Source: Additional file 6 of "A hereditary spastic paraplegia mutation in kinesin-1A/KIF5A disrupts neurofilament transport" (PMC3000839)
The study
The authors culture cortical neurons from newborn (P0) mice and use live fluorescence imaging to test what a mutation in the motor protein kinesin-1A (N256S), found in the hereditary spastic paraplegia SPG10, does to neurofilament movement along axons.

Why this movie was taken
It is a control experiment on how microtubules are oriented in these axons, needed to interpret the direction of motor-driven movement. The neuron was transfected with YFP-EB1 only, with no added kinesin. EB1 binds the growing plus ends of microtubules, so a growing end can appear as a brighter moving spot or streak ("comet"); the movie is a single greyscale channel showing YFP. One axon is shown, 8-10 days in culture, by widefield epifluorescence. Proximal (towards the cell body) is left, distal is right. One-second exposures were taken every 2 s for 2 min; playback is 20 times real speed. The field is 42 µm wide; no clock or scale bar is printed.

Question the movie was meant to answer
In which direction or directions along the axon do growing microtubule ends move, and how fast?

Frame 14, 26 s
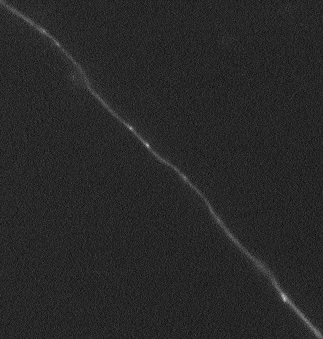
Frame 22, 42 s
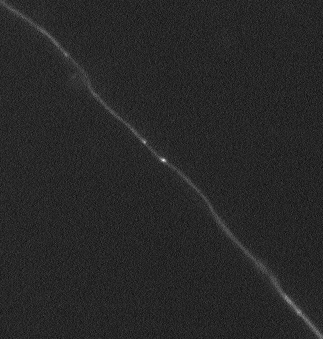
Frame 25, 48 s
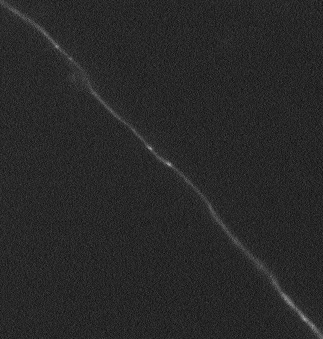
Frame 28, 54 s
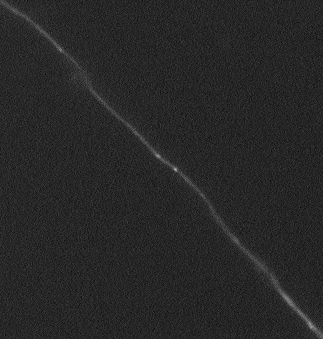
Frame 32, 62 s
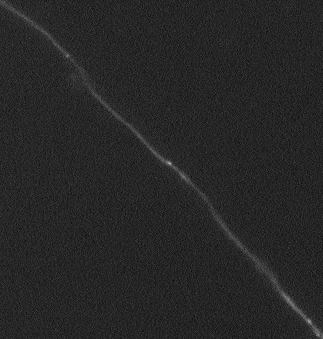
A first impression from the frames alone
Both long-tracked mid-axon tips slow or stall at the same place, where a stationary EB1 spot stands before and after they arrive. Seen: a faint spot stands still here at 24-28 s, before either tip arrives. The leader slows and smears here near 62 s, then goes on. The rear tip drops from about 0.19 to 0.08 µm/s, creeps into the same place by 80-84 s and loses its comet. A faint, nearly stationary spot is again visible here at about 92-106 s. By eye all of these fall within a few tenths of a micrometre. Known: presynaptic sites, organelles and MAP-rich patches can locally alter plus-end growth in axons. Inference: a fixed feature favours pausing or termination, and the faint spot may be a paused end, a short microtubule or a local pool of EB1. This goes beyond the two slowings in the notes, because the spot also persists after both comets are lost. Two tips and chance overlap limit confidence.

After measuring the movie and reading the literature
Two microtubule tips slow at one axon spot
In one mouse axon, both of the two microtubule tips that reached a certain half-micrometre stretch slowed there, where the axon is faintly brighter and a still EB1 spot had glowed earlier, but two tips on one axon cannot show that the place causes the slowing.

The deciding test, many tips crossing this site with a synaptic or organelle marker, cannot be run: one movie, one channel, two tips. So the cause stays open.

What is seen is this. In one axon, 2 of 2 microtubule tips that reached a point about 33-34 µm along it slowed there. The leading tip fell from 0.233 to 0.124 µm/s at 58-68 s and recovered to 0.212. The rear tip fell from 0.219 to 0.087 µm/s at 70-84 s, dimmed and ended. Between about 20 and 28 s, before either arrived, an EB1 spot stood at 33.5 µm. It was one of only 2 standing peaks among 111 on the whole axon, although a window 4 s later fitted 0.06 µm/s for it. The stretch is also about a quarter to a third brighter than its empty flanks when no comet or spot is in it. Constant-speed synthetic comets over this profile kept their speed, and the axon did not shift measurably.

Part of the first reading fails. The late spot at 84-110 s is weak (SNR about 3), does not pass the standing-spot threshold, and runs on from the rear tip on the kymograph. It is most simply that tip's stalled remnant, not a second sighting. The rear tip also began slowing about 1.3 µm early, where the leader was fast, which fits poorly with a point barrier.

Other measurements also speak against a special place. The leader slowed as much near 28 µm, where the rear tip ran fast, so the tips agree at only 1 of the leader's 2 clear slow zones, and their speed profiles do not match (r=-0.38). Starts and ends do not cluster. Speed follows static brightness in neither of these tips, and in only 1 of 6 tracks at p<0.05. A random site would meet such a leader slowing 19% of the time. The triple coincidence, about 0.005, was computed after it was seen.

The source paper plots this movie as Figure 7A, where the rear track's bend is visible, but reports only direction and speed. The nearest paper opened, PMC4962100, describes spatially homogeneous catastrophe in axons and steady speed until the end. Others place plus ends at presynapses, as cited in PMC12619239, or report standing EB comets (PMC12876149).

I conclude that the shared slowing is real, and that a fixed feature and chance are about equally likely.

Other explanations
1. Chance overlap of two independently variable tips (about 42%).
- For: a random site of this width meets a leader slowing this deep 19% of the time. Starts and ends are not clustered (nearest-neighbour distance 1.96 µm against 1.52 expected, p=0.93; 1 of 19 hand-read events lies within 1 µm of the site).
- Against: adding the early-spot coincidence gives about 0.005 in a simple null, and standing peaks are rare, 2 of 111. Both figures are post hoc.

2. Measurement artefact: pull by a static patch, or drift (about 3%). Disfavoured by static subtraction and synthetic comets and by the drift check.

3. Optical or geometric effect: the axon tilts or tips leave focus there (about 7%).
- For: comet amplitude falls with speed in both tips.
- Against: width is unchanged at the site (0.226-0.236 µm between 31.5 and 35 µm), and the leader recovers brightness beyond it. No focus series exists to settle it.

The early spot may be a paused plus end, a short-lived start that failed to grow, or an EB1-binding organelle. One channel cannot separate these.

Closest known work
Nearest opened: PMC4962100 (in parts). EB1 tips in axons of human neurons are uniformly distributed, with spatially homogeneous catastrophe and rescue rates, and do not change growth speed significantly until catastrophe; it suggests that large obstacles in crowded axons raise catastrophe. Same: EB1 tip tracking in axons, and obstacles proposed. Differs: no site is followed for repeated tips, and the rear tip here slows before it ends. Left as new: one site where 2 of 2 tips slowed.

- PMC12619239 (opened in parts): cites Guedes-Dias 2019 and Qu 2019 for presynapses being rich in dynamic plus ends and hotspots of nucleation. Differs: no synapse is marked here. Guedes-Dias (PMC6342647) was tried and not available.
- PMC12876149 (opened in parts): stationary EB3 comets in adult retinal ganglion cell neurites. Differs: not linked to passing tips.
- PMC3712912 (opened in parts): dynactin p150 suppresses catastrophe in neurons; not site-specific in the passages read.
- PMC10527734 (opened in parts): review of presynaptic precursor transport; nothing on stalling sites in the passages read.
- PMC5383399 (abstract only): KIF21B induces plus-end pausing. A possible mechanism, not a site.

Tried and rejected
- Static-patch pull on fitted positions: not supported.
- Drift: not supported (one axial value contaminated by a comet).
- General link between slow growth and bright segments: not found. My first version used random circular shifts and gave too strong a p for d1; with exact shifts d1 is p=0.06 and p2 is p=0.021. Rear points before 6 s and p2 points before 16 s were dropped as mis-assigned to neighbouring comets or unclear.
- Clustering of comet starts and ends: none (p=0.93, and 0.89 below 50 µm). Events were read by eye, so a weak negative.
- Late spot as a separate standing object: not supported.
- Base rate of standing spots: 2 of 111 peaks; the other is at 21.2 µm at 108-116 s. The same search does recover moving comets (107 peaks).
- Ten searches gave no title or abstract on repeated stalling at one unmarked axonal site; this covers open papers only.

